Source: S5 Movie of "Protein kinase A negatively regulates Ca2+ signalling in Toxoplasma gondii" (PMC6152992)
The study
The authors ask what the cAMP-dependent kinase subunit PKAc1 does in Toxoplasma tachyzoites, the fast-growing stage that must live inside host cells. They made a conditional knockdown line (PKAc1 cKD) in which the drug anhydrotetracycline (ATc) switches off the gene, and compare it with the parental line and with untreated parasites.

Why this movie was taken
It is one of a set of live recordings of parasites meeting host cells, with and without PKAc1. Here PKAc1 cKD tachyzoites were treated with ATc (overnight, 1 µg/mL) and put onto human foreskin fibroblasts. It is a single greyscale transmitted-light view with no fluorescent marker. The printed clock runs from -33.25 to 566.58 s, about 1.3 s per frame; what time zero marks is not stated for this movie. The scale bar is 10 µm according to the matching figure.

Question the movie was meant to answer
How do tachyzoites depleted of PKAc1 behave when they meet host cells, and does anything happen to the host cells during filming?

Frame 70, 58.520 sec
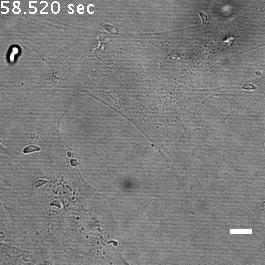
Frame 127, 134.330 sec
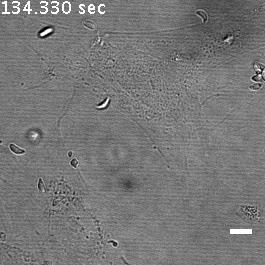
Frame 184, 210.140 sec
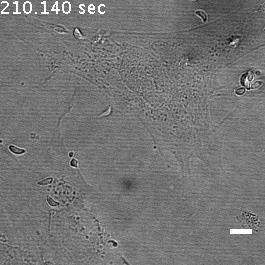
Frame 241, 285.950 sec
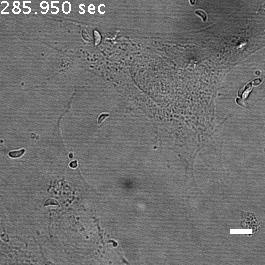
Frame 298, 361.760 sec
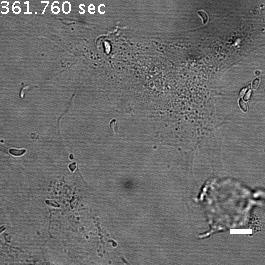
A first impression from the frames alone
A parasite stays inside for only about a minute, and only the host it left then collapses. Seen: a tachyzoite lands, shortens as it enters around 0 s, and lies as a faint oval until 66.5 s. A bright crescent replaces the oval at 67.8-69.2 s. Host cytoplasm coarsens near that site from about 72 s, then the cell retracts and shows a sharply outlined nucleus. The lower fibroblast is touched by parasites for ten minutes and stays spread. Established: normal exit follows replication, and PKAc1 has been linked to restraining calcium-driven motility. Inference: without PKAc1 the parasite does not switch off motility and secretion after entry, so it wounds the host from within or on leaving. Entry and exit are read from contrast alone, and this is a single event.

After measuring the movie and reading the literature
Parasite enters, leaves, and its host collapses
In this one movie a Toxoplasma parasite lacking the kinase PKAc1 appears to enter a human cell, leaves about a minute later, and that cell starts to shrivel at almost the same moment; the paper already reports and plots this.

One event is at stake: one parasite, one collapsing host, one stable comparison cell. Whether the parasite was truly inside, used PLP1, or breached the host membrane cannot be tested in this unlabelled movie.

A tachyzoite depleted of PKAc1 drops onto the central fibroblast, shortens from the rear around clock zero and becomes a faint oval, the usual look of entry. It lies almost still until 66.5 s. At 67.8 s a bright tip appears beside the oval, and by 69.2 s a bright, free crescent sits at the host margin with nothing left at the old site. The stay is about 68 s from the start of entry.

The host then changes. Its local texture is flat before that moment and rises by about 40% (11.9 to 16.8), while the lower fibroblast and empty background stay flat. The margin later pulls back and the nucleus becomes sharply outlined. A ramp fit puts onset at 65 s and a stricter threshold at 70.5 s; simulation shows the fit can run several seconds early. Exit and damage coincide, and which came first is unresolved. No wave from the exit point is established.

The pattern repeats in 2 of 2 other depleted, PLP1-positive movies and is absent in 3 of 3 others: parental with ATc, same line without ATc, depleted without PLP1. These are by eye, one host each.

The reader's mechanism matches the paper's conclusion: without PKAc1, calcium is not damped after entry, and early exit and host damage largely need PLP1, though a few parasites without PLP1 still exit. Junction and host-membrane labels in the same line support true entry. Two parts are weaker. 'From within or on leaving' is unresolved. 'Only the host it left' rests on two cells; the lower one shows no entry, a top-right patch also coarsens later, and a detached body floating through suggests collapse elsewhere.

None of this is new. Figure 3Cii shows this same parasite and host, outlined before and after collapse. The text describes direct exit, and Figure 3D plots 26 depleted entries, most but not all collapsing within 600 s, against 32 controls with none. The text swaps the S4 and S5 citations, a labelling slip. Later work credits the idea to this paper and to Jia and colleagues 2017, which I could not open. What is left, the order of wounding and exit, needs an impermeant dye or a host calcium reporter. The finding is real, repeated, and already in the source paper.

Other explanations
1. The parasite slid under or into a fold of the cell and never entered (about 5%). For: contrast alone cannot exclude it. Against: it shortens from the rear and fades in place; labelled parasites of the same line form junctions and vacuoles. Deciding test (junction or vacuole label) cannot be run here.
2. The host was already dying and its collapse made the parasite leave (about 3%). For: fitted onset (65 s) is nominally before exit (67.8 s). Against: texture flat from -33 to about 60 s; 0 of 32 control entries collapsed in 600 s (Fig 3D).
3. Wounding by other parasites touching the cell (about 2%). For: others lie on its upper edge. Against: timing matches this one parasite.
4. Focus or stage drift (<1%). Against: lower fibroblast and background texture unchanged.

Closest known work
PMC6152992 (opened): the source and nearest; same event, same controls, population counts, and several of the checks the reader proposed (RON4 junction, host membrane label, PLP1 knockout, with and without ATc). No passage I read or keyword search found an impermeant dye, a host calcium reporter or a touched-only host score. Left as new: nothing established.
PMC11321763 (opened by keyword): cites Jia 2017 and Uboldi 2018 for PKA C1 preventing premature exit; same idea, no such movie.
Jia et al. 2017: not found in the search and not opened; known only through the source's discussion and PMC11321763.
PMC3406079 (opened by keyword): hosts injected but not invaded, including by aborted entry; no PKA, no collapse in the passages read.
PMC4223073 (abstract only): acid pH drives secretion, cytolytic activity and egress; related mechanism only.

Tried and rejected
A wave of change from the exit site: rank test not significant, linear fit weak. Host change leading exit: inside method bias. A vacuole remnant: small round bodies right of the exit at frames 81-98 are too faint among coarsening cytoplasm. Whole-field texture ratio as a cross-movie score: agrees in direction but too confounded to rely on; my first report wrongly said it did not separate the movies. Lower fibroblast as a touched-only control: stable, but one cell.

